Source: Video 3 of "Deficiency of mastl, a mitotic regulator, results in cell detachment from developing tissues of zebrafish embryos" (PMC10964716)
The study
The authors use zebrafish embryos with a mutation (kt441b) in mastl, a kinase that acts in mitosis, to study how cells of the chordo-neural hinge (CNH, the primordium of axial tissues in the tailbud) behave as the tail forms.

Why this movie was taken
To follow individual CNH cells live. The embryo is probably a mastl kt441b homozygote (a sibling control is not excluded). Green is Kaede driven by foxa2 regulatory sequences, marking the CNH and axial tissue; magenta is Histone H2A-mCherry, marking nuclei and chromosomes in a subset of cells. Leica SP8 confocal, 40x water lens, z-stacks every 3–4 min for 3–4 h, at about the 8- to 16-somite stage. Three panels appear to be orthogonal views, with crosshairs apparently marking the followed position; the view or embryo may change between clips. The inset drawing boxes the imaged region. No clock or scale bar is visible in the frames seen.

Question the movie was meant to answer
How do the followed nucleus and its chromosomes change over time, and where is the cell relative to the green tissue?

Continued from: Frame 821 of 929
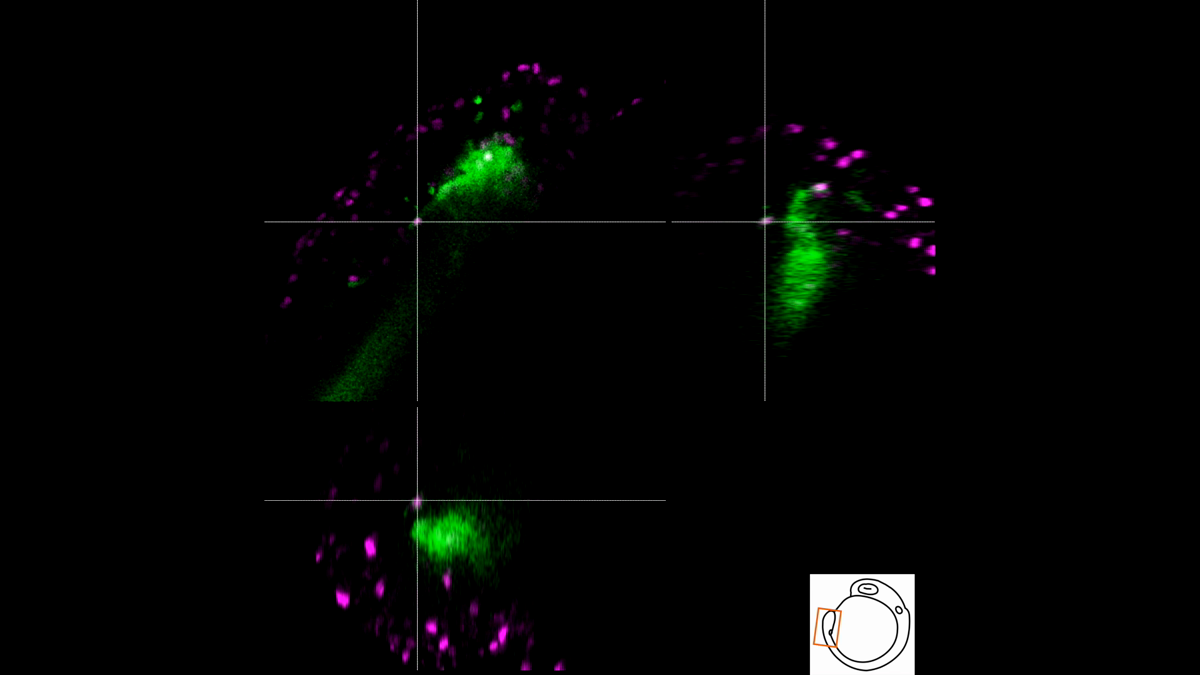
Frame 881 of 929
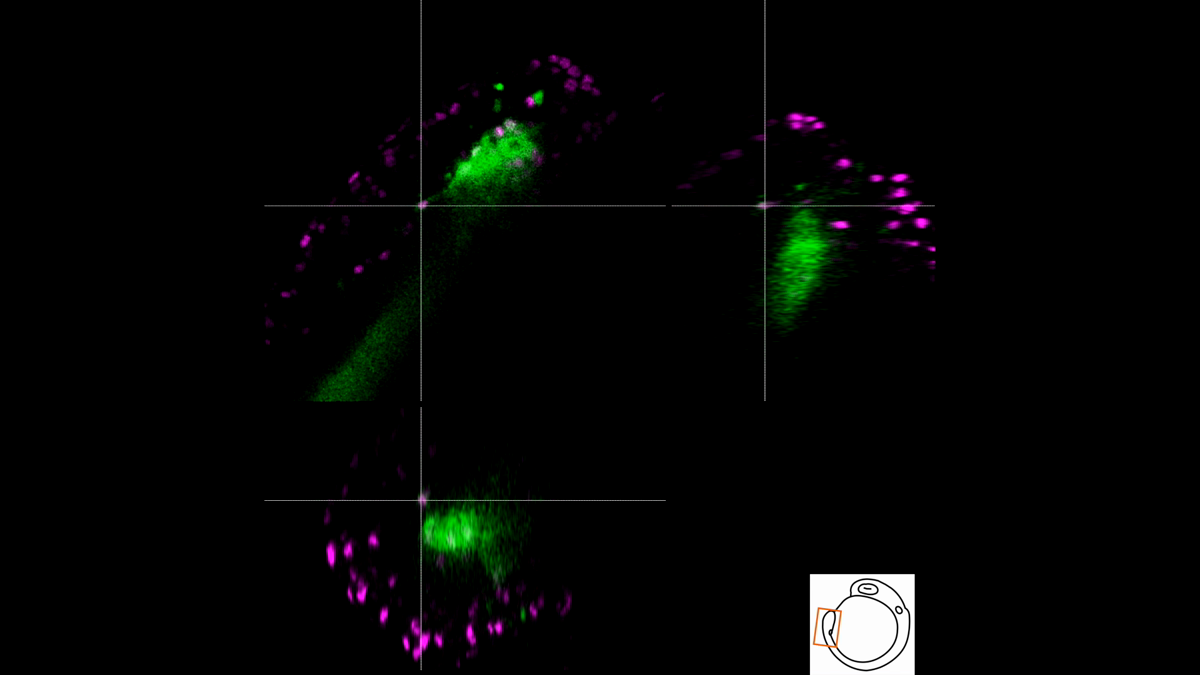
The followed cell loses its place over the axial primordium's edge, mainly because the rod moves from beneath it. In cross-section the Kaede edge underlies the nucleus at first, becomes roughly flush midway and ends just medial to it, while the gap in depth barely changes. The cell advances posteriorly nearly in step with the tip and drifts sideways about as little as the bright flanking nuclei. The tip and the Kaede bodies beyond it shift farther sideways, so the cell probably travels with flanking tissue as the tailbud bends. No active retreat is required. The side-view slice likewise loses the rod's posterior arm as the tip leans away.

The rod's tip briefly puts out a pointed Kaede-positive projection: it is short at 841, longest at 851, a blunt knob at 861 and gone by 881, although the optical plane stays at one depth. A hinge cell is probably extending and retracting a protrusion, though a cell squeezing through the plane could look alike.

Beyond the tip, one Kaede body stays paired with a compact H2A nucleus through most of the interval. I should therefore withdraw fragmentation as the favoured reading for that body: a displaced, nucleated cell is now likelier, although a neighbour engulfing Kaede debris remains possible. The two smaller Kaede spots persist without clear H2A.

The followed chromatin stays compact and Kaede-associated, with no division resolved.

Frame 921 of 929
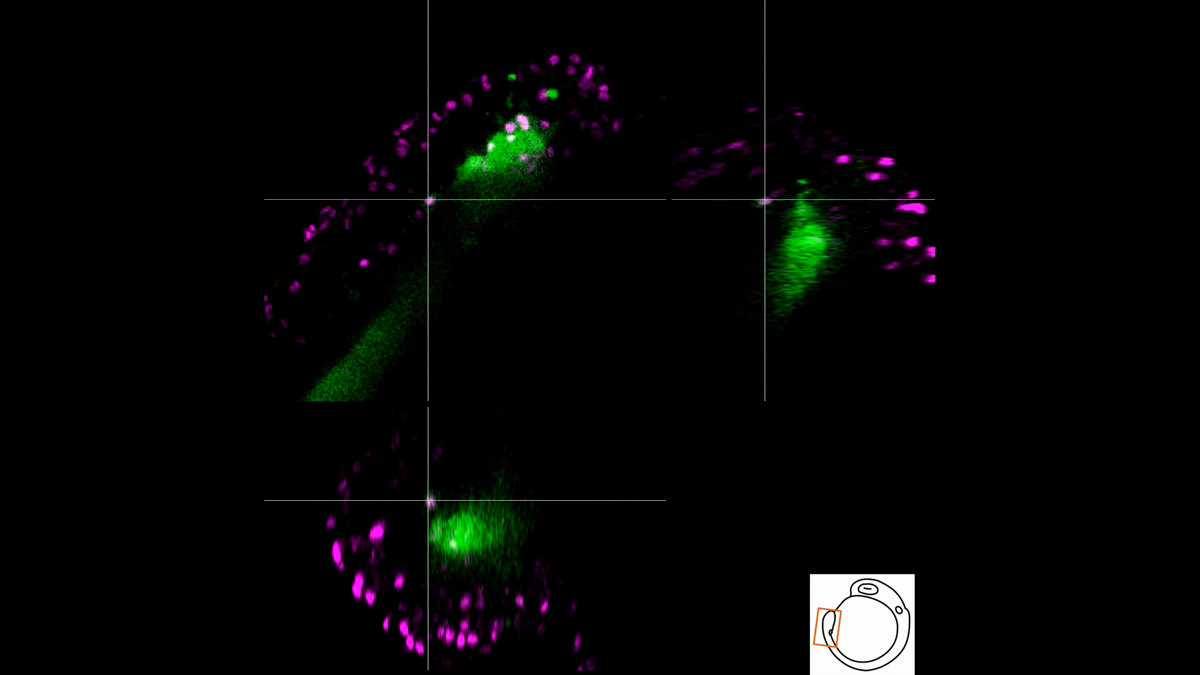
The followed cell has settled beside the axial primordium and is now carried along with the growing tail. In cross-section its nucleus stays flush with the rod's lateral edge and just above its upper face. Its small posterior and sideways shift closely matches that of a bright flanking nucleus, while the tip and the Kaede bodies beyond it swing farther sideways. Passive transport in flanking tissue is enough to explain this, and neither re-entry nor renewed exit is visible. Kaede reappearing posterior to the cell in the side view probably reflects the slice moving medially back through the rod.

Beyond the tip, one Kaede body remains paired with a compact H2A nucleus, which supports a displaced cell. They lie side by side rather than nested, so a neighbour touching Kaede debris remains possible.

H2A brightens across tissues late, probably through gain or display rather than division. The followed chromatin stays compact and Kaede-associated; a faint streak newly beside it in depth is probably a neighbouring nucleus, since no plate or daughters are resolved.

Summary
The tailbud lengthens the body axis while its chordo-neural hinge supplies cells to the midline tissues. Here the foxa2-Kaede rod extends and its posterior end leans and bends, with transverse bands in the older part consistent with notochord stacking. Each time point is held for ten frames, and one is shown twice (61 and 71), giving 92 time points. At 3–4 min each this is about 4.5–6 h, longer than the stated 3–4 h, so I give frame numbers.

The followed progenitor begins inside the rod, and its chromatin separates into two groups at about 41–61, probably a division. This movie then follows one product. It moves gradually to the rod's lateral edge (101), separates (121–191), climbs above the rod's upper face (231–261), and wanders in depth and sideways while isolated (281–551). It drifts back to the rod's upper shoulder (591–723), passes over its edge (821), and ends flush with that edge, just above it (881–921), without visible re-entry. Flowing, bending tissue probably carries it much of the way, with active migration or pushing possible.

A companion recording of the same embryo shares frames 1–51 and then follows the other product. That cell also leaves the rod, is visible here as the mottled body at 281 and the nucleated body near the tip at 481–661, and in the companion ends embedded in the Kaede tissue. The abrupt Kaede and H2A brightness steps, several of them at reframing jumps, are display or acquisition changes, not foxa2 responses.

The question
Largely answered for position. The nucleus goes from within the Kaede tissue (1), gradually to its edge (101), outside it (141–701), then to beside and just above its edge (723–921). Its neighbours carry over from 91 to 101, so the exit from inside the rod is reasonably secure. Kaede around the chromatin at 421 and 551 supports foxa2-lineage origin.

For the chromosomes, one nucleus probably becomes two at 41–61. Two bright pieces part from a mottled mass, the followed chromatin is lobed at 71–81, and from 91 it is one small, compact body with no further division or fragmentation resolved. No metaphase plate is seen, so normal division, uneven segregation and early fragmentation cannot be fully separated; nor can condensed, pyknotic and small interphase chromatin later. Without a matched sibling control, the movie cannot attribute this behaviour to mastl loss.

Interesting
1. Two probable sisters start together, both leave the rod, and end differently: one is embedded in it again, the other only reaches its edge. Confidence in the positions is good, in the sister relationship moderate. In wild-type zebrafish, floor plate and hypochord cells migrate posteriorly beside the hinge, while cadherin 2 holds them to it and its knockdown detaches them (PMC12309693). The displaced cells might be such peripheral hinge cells with weakened adhesion. Cdh2 staining with floor plate and hypochord markers, in mutants and siblings, would test this.

2. The followed cell repeatedly reverses direction (281, 351, 541, 701) rather than progressing to the surface. I am fairly sure of the reversals, unsure of their cause. A brief pointed projection from the rod tip (841–861) suggests that hinge cells can protrude. Membrane and F-actin markers, with many flanking nuclei tracked, would separate wandering from passive shear.

3. Several further Kaede-positive bodies lie outside the rod, and one beyond the tip is paired with H2A (831–921). Confidence that they were shed is low to moderate, because no exits were seen; some may be endoderm, dying cells or debris. Photoconverting Kaede in the hinge, staining active caspase-3 and counting in siblings would test this. The nuclei curving round a Kaede-poor hollow at the tip (641–731) may border Kupffer's vesicle, with low confidence; aPKC and cilia staining would tell.

